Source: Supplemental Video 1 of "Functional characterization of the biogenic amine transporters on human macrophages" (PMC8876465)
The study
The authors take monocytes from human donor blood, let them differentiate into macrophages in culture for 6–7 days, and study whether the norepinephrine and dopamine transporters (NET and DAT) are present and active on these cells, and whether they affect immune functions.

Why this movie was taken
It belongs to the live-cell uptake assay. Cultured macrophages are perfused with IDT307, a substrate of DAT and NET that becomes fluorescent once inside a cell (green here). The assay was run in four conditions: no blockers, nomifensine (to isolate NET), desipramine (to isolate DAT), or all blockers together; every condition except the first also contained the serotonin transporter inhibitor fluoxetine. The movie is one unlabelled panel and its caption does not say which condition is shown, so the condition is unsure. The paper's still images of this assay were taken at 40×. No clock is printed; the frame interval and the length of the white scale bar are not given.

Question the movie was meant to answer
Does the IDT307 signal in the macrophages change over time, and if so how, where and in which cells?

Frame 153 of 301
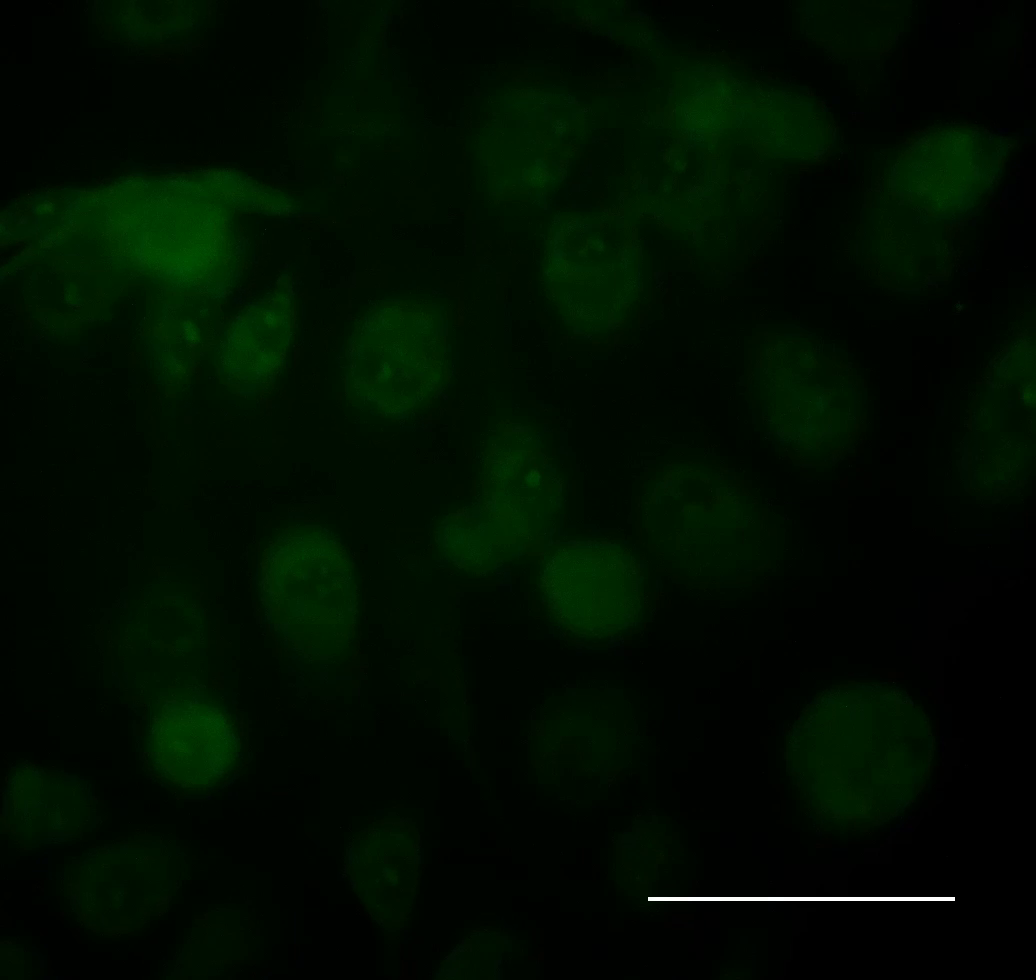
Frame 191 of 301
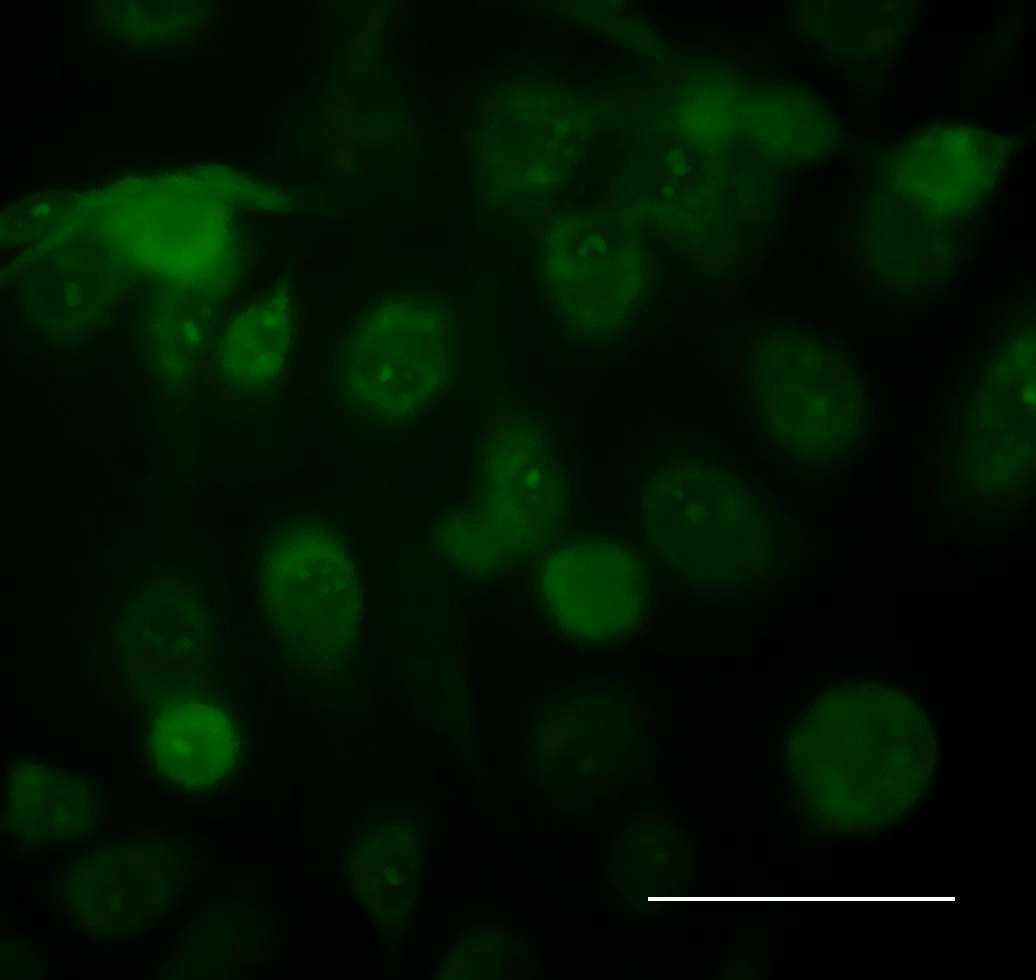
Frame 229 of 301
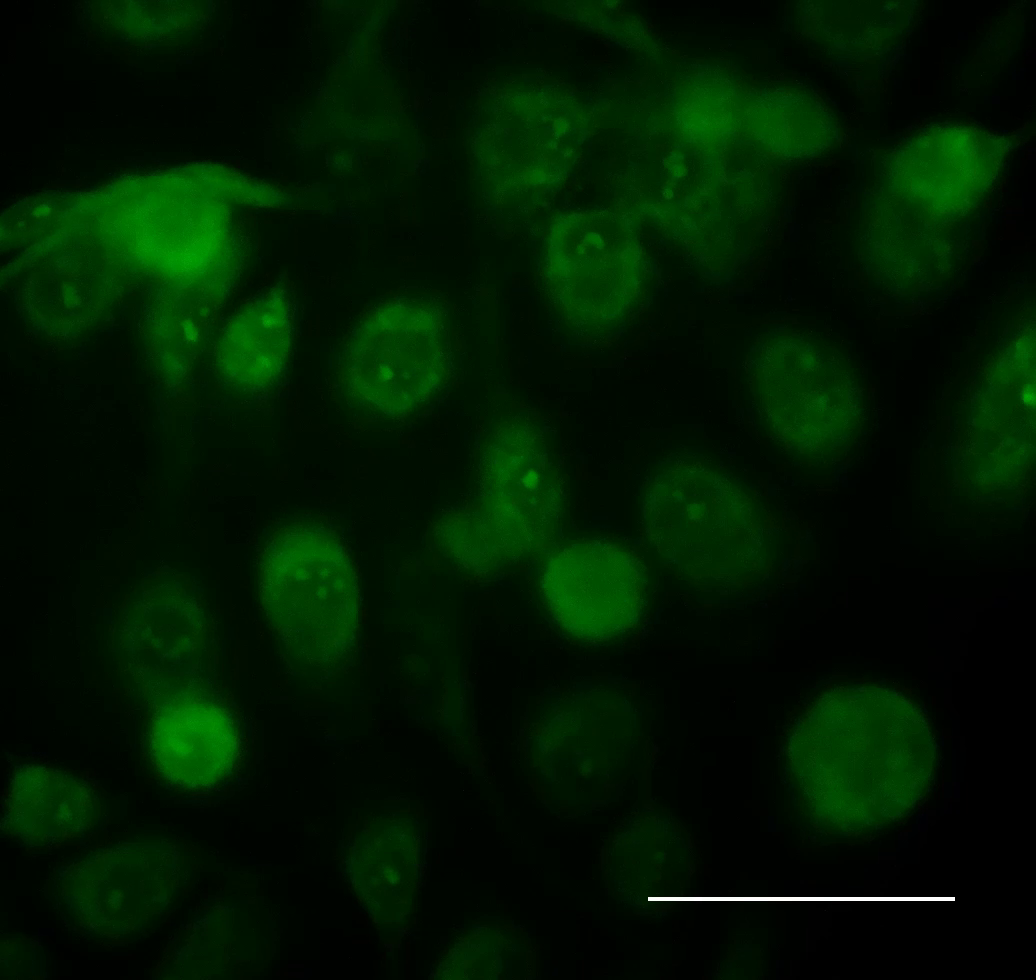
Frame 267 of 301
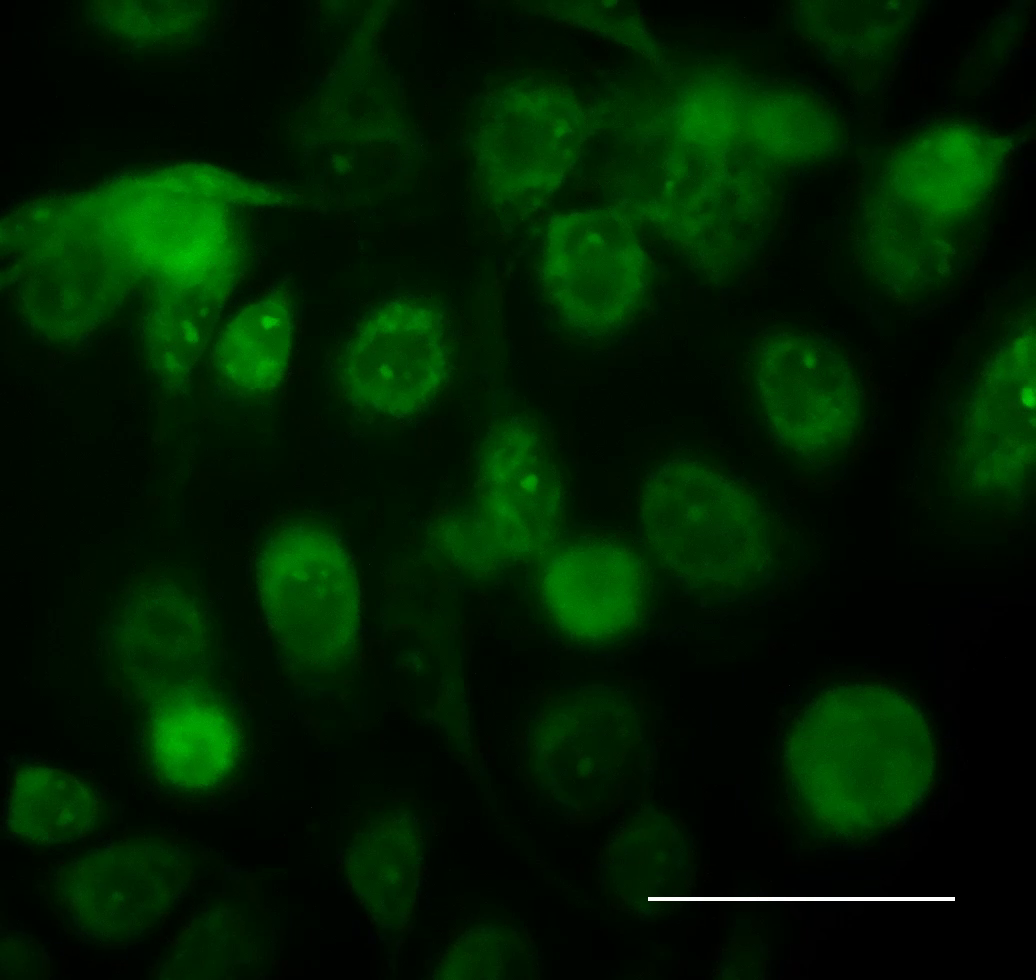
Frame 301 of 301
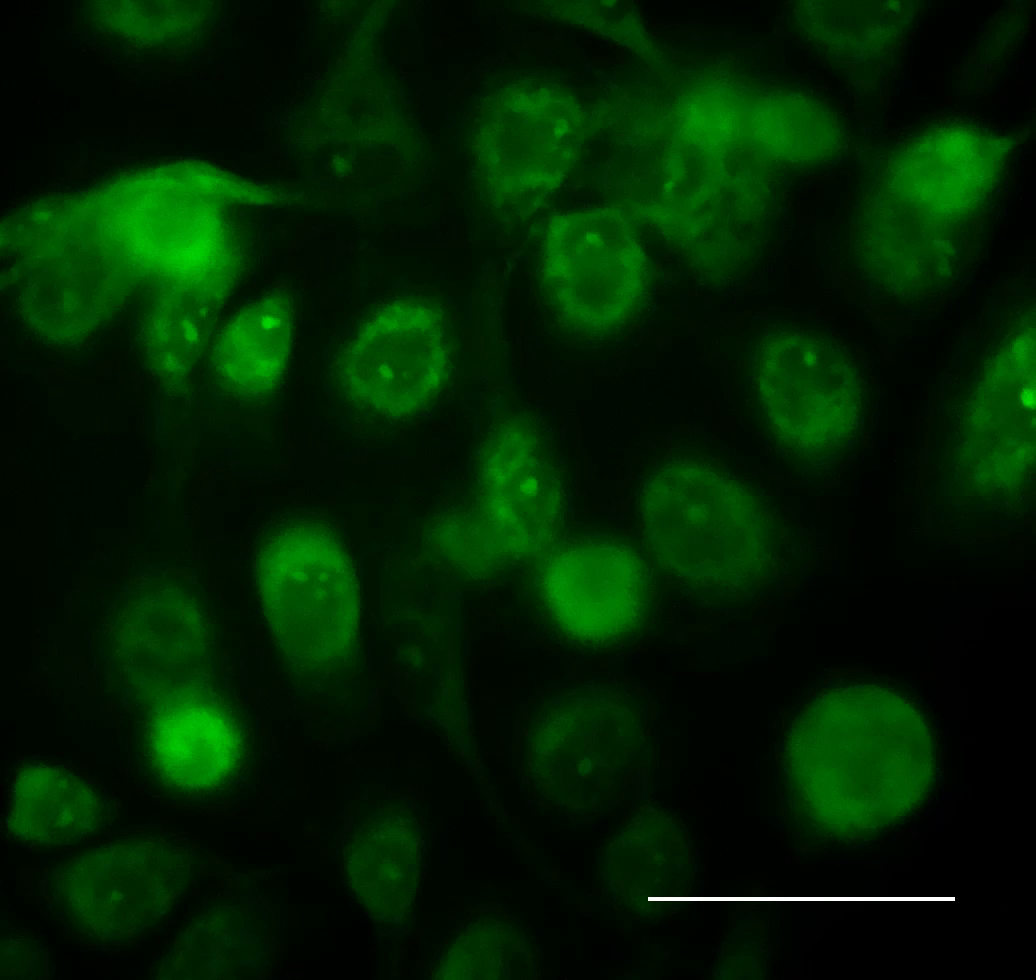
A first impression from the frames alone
Imported transporter substrate marks stable nuclear spots, probably nucleoli, in living macrophages. Seen: one to several irregular spots per cell appear from about 134-140, keep their positions for more than 100 frames and brighten with the cell. Known: a related MPP+ cation accumulates in nucleoli as well as mitochondria of other cells (PMC6107127). Inference: part of the assay signal is RNA binding after entry, so total brightness mixes carrier activity with the cell's RNA and mitochondrial content. Two macrophages with equal transport could therefore score differently.

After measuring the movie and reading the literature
Transporter dye lights up nucleolus-like spots in macrophages
As human macrophages take up a fluorescent transporter substrate, compact spots that hardly move light up in dark, nucleus-like areas of some cells; they are probably nucleoli, a known off-target stain of this dye, but no nuclear or nucleolar marker was used to prove it.

The tests that would settle identity cannot be run: there is no DNA stain, nucleolar marker, RNase treatment, z-stack or second movie. What follows is a pattern plus a likely identity.

The pattern is real. I measured 13 hand-picked spots in 11 macrophages. Averaged pre-dye frames show a juxtanuclear glow and no visible spots, although compression could hide faint ones. Field brightness starts to climb near frame 111; 10 of 13 spots appear in frames 126-146, and 3 earlier, at 91-101. Contrast clearly exceeds the 95th percentile of 400 random in-cell points for 10 of 13, ties it for 1 and falls below for 2; the spots were chosen for brightness. Ten of 13 hold position within 1.3 px SD to frame 255, but 4 shift by 7-11 px by frame 301. The nuclear setting is clear by eye in 5 of 11 cells only.

For those five, nucleolar staining is the best explanation (about 0.8): compact bodies in dim, nucleus-like areas, with an inferred size of a few micrometres. Vesicles over the nucleus remain possible. Focus is a partial confounder: two of seven cell edges sharpen later, and after the disturbance near frame 262 some spots lose contrast while others gain it. It is unlikely to create the spots, because no consistent sharpening accompanies onset, but it may affect their apparent onset.

The property is already known. IDT307 is APP+. PMC6107127 states that the dimethylamino derivative of MPP+, the same molecule, accumulates nonspecifically in nucleoli; the primary source it cites could not be opened. That paper's own iodinated probe did not do so. Related dyes stain nucleoli through RNA, which is untested here. What is left as new is the cell type and timing.

The suggested consequence, that RNA content distorts uptake scores, is not established. Each spot's excess light is 0.5-2.4% of the local signal. Binding in cytoplasm or mitochondria could matter more, since APP+ brightens on adhering to intracellular compartments, but this movie cannot separate it from transport.

The source paper normalises and plots whole-cell signal and no passage describing these spots was found. Similar unremarked spots appear in CHO cells in Supplemental Figure 3A, and perhaps in macrophages in Supplemental Figure 6C. Supplemental Figure 7 was read as text only. Interest is low: a caution for users of the assay.

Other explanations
Probabilities for the 5 clearest cells.
(1) Vesicles, lysosomes or mitochondria above or below the nucleus in a widefield image: 0.10 (higher in the other 6 cells). For: no DNA stain; bright bodies also occur at cell rims and in the upper-right group; 4 of 13 spots shift 7-11 px by frame 301. Against: few, compact, mostly fixed to frame 255, lying in the dark area.
(2) Focus change alone revealing pre-existing bodies: 0.04. For: normalised sharpness rises from frame 140 (0.0044 to 0.0070); 2 of 7 cell edges sharpen after about frame 160-200 (375R, 585L); disturbance at 262; opposite-sign late contrast changes. Against: no consistent edge sharpening at the onset (frames 120-150) across the 7 edges, and spot light rises many-fold with dye. The exact onset frame remains confounded with focus.
(3) Chromatin clumps or other nuclear bodies: 0.04. For: not excluded without markers. Against: surrounding nucleoplasm stays dim.
(4) Compression artefact: 0.02. For: steps every 25 frames and blocks in dim frames. Against: spots persist in averages over many frames.

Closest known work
Nearest opened: PMC6107127. It states that 4'-(dimethylamino)-MPP+ and related derivatives accumulate nonspecifically in nucleoli and other organelles, which limits their use. Same molecule as IDT307. Differs: cell type. Its own probe, 4'I-MPP+, showed no significant nucleolar fluorescence, so the first reader's citation holds only for the dimethylamino compound. Left as new: only the cell type (macrophages) and the timing, neither with a marker.
PMC3656749 (Karpowicz 2013, the cited primary source) and PMC3308769 (Solis 2012): tried, not in the open collection.
PMC8192120 (opened): APP+ brightens on adhering to hydrophobic intracellular compartments; no nucleolar passage found.
PMC8203837 (opened): confirms IDT307 = APP+; HEK uptake.
PMC10003335 (opened): related but longer dimethylamino-phenyl methylpyridinium and quinolinium dyes stain nucleoli and mitochondria via RNA.
PMC4385325 (opened): ASP+ and NET; no nucleolar passage found.
PMC9857305 (opened): review on DAT in immunity; no match for IDT307 or nucleoli.

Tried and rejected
Edge-sharpness test for refocusing: too noisy in dim frames to time focus; 2 of 7 edges sharpened later, the rest were flat or fell. Automatic LoG detection gave 122 candidates, including rims and vesicles, so hand-picked spots with 400 random in-cell controls were used. Late levelling of spots against cytoplasm as saturable binding: rejected, coincides with the disturbance near frame 262 and goes the other way in c89. No second movie exists.

